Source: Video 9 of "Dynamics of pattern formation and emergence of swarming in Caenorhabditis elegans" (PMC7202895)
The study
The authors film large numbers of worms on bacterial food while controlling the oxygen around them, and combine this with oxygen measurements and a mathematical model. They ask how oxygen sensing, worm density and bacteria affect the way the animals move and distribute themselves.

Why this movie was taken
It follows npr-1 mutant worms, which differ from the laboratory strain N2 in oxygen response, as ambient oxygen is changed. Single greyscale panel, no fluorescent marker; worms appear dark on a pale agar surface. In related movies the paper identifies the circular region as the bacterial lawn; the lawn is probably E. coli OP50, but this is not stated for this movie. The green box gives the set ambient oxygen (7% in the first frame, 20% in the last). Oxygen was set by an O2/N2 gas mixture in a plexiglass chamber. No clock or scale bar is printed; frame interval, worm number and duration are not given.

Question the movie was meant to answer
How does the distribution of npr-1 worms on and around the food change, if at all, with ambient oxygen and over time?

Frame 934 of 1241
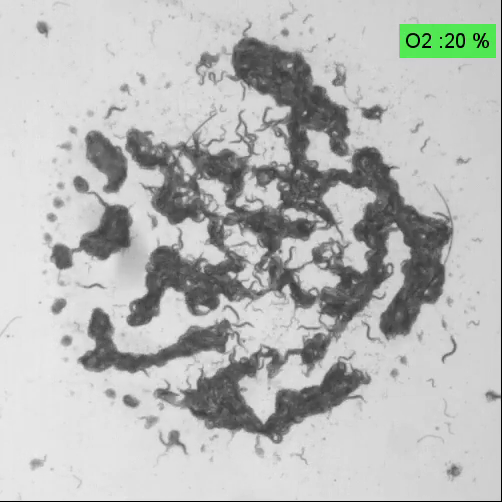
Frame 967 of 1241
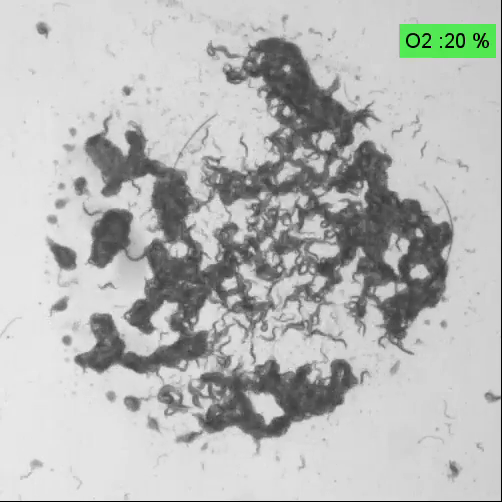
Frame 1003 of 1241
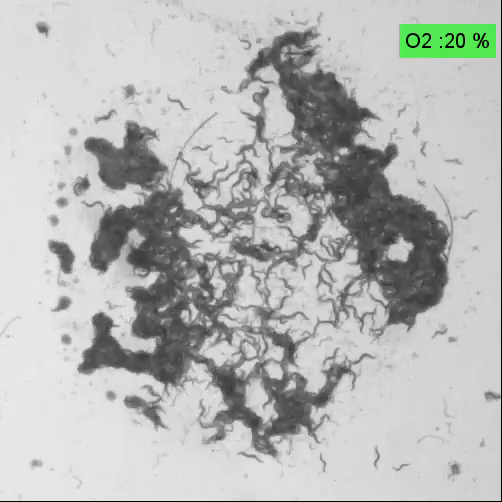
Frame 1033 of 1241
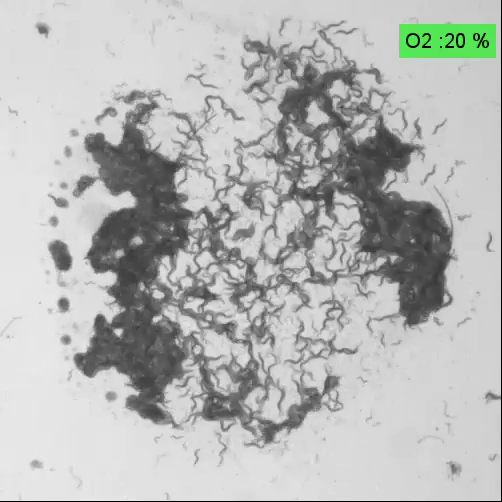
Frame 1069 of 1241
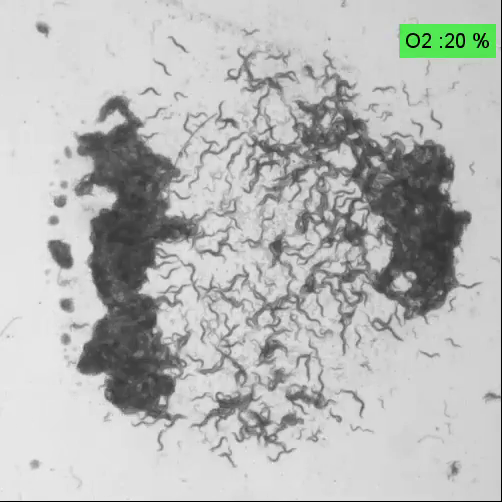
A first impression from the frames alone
Groups exceed their long-stable band width just before they collapse. Seen: bands keep a width of about one body length for hundreds of frames, yet once the centre loosens, the left column and right crescent grow to roughly two to three times that width by eye and look very dark, so worms are probably stacked. A simple balance between respiration and oxygen diffusion at constant 20% does not predict a sudden rise in preferred width. Inference: as bacterial respiration falls, a small group can no longer keep its interior low in oxygen, so only larger groups survive. The minimum viable group size would rise until none is viable, giving large masses followed by total collapse. Alternatives: worms leaving the centre pile up at the lawn edge, or they track the last food.

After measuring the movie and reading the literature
Late worm masses widen as the centre empties
In this one movie, after hundreds of frames as bands about one body length wide, the worms in the middle of the lawn break up and two masses at its left and right sides grow about two to three times wider before they too fall apart; whether small groups fail because they are small remains open.

First, what is missing: this movie has no oxygen or bacterial signal, worms cannot be followed individually, and only one movie shows the whole transition. Cause is therefore inferred.

The change itself is real. From about frame 430 to 900 the npr-1 worms sit in bands roughly one body length wide. From about frame 985 both remaining groups, left and right, thicken steeply: median thickness across the field goes from 28 px at frame 898 to 68 px at 1096, and the left mass reaches nearly three times its earlier width, the right up to about twice. The plateau was not perfect, as the widest bands were already creeping up. The masses are only slightly darker than young bands, so they mainly spread; stacking is not shown.

The likeliest account is recruitment. As the centre loosens, optical density, a stand-in for worm number, falls by 17.7 there and rises by 14.6 at the left and 2.7 at the right, with the total nearly constant. At the left the gain begins before the widening; at the right it begins after, so merging of neighbouring bands probably starts the growth there. Band survival depends more on position than thickness (AUC 0.80 against 0.57).

The first reader's idea, that the smallest viable group grows as bacterial respiration falls, gets mixed evidence. A rule uniform over the lawn is contradicted: 6 of 6 small clumps at the left margin outlast far larger central bands. But at the other margins 0 of 8 persisted, against 11 of 22 in earlier windows, while thick masses beside them lasted longer. Some were absorbed and some lost to the tracker. Thick inner bands also held on a little longer at first, though not in the next interval. A local, food-dependent size effect thus remains possible.

The GFP movies suggest why groups fail. In 2 of 2, by eye, a large mass persists while bacterial signal fades and breaks up once it is gone. The authors' simulation, without food consumption, coarsens slowly with no jump. The density movies end too soon to test it.

The source paper covers most of this: Fig 4c is a still of this stage, and its legend blames food consumption. Ding and colleagues described clusters dispersing and re-forming as food is depleted. What is left is small: the paper's curve saturates near 1.8 mm, while this movie goes on to a second widening. Filming a GFP lawn at this scale, with oxygen profiles in small clumps and late masses at each margin, would show whether size or remaining food decides survival.

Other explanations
1) Minimum viable size rising as bacterial respiration falls. Uniform across the lawn: about 3%. Local, depending on remaining food, and helping decide which groups dissolve: about 20% as the main driver.
Against uniform: 6 of 6 small clumps on the left margin tracked from frame 850 are still there 198 frames later; a stricter tracker followed 5 of 6 to 1048 or beyond, losing one at 934. Most vanish as the mass reaches them. Inner thick bands fared no better than thin at 934 to 1024 (12% against 10-20% kept).
For local: at the other margins 0 of 8 small clumps from frame 850 last 198 frames, against 11 of 22 in three earlier, overlapping windows (4/7, 3/7, 4/8); neighbouring thick top and bottom masses last longer, to about 1000-1030. The crops show the right clump joining the neighbouring mass, and bottom and top clumps loosening or becoming hard to follow, so absorption, dispersal and tracker loss are not separated. Thicker inner bands also kept better at 898 to 988 (54% against 14-17%), and thickness gains weight at 1024 to 1078 (standardised coefficient 1.51 against 1.90 for radius).
2) Band merging at constant food: about 6% as main cause, contributor at the right. Against: simulation has slow steady coarsening only.
3) Passive pile-up at the lawn edge: about 4%. For: masses lie at margins. Against: top and bottom margins empty.
4) Stacking or imaging artefact: about 2%. Against: dense left area rises about threefold while core OD rises about 12-20%.

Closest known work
Nearest, PMC7202895 (source, opened): same movie, same late large masses, depletion named as cause. What is left: numbers for a second widening, its timing against the shift of worms, and clump survival by margin. PMC6522220 (Ding 2019, passages opened): 40 npr-1 worms; clusters move with apparent local food depletion, disperse and re-form elsewhere, several can co-exist, and they disperse at complete depletion; a model with food-dependent speed reproduces this. Same kind of mechanism; no band-to-mass widening found in the passages read. PMC8354456 (starved L1 aggregation model, opening of abstract only, not opened): different trigger. Five searches (26-28, 34, 35) found no paper on a rising minimum group size in worms; they cover open titles and abstracts only.

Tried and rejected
My first draft said small clumps survive and so rejected the size idea; tracking all margins showed this holds only on the left, so it was withdrawn. Skeleton-median width stays flat because loose worms add thin fragments; replaced by area-weighted thickness and strip width. Splice and exposure artefacts: not seen. Dark area in GFP movies: field and mass are not separated and the view shifts, so only a rough trend. Absolute scale from Fig 4c: inconsistent with worm length. No seconds per frame could be assigned.

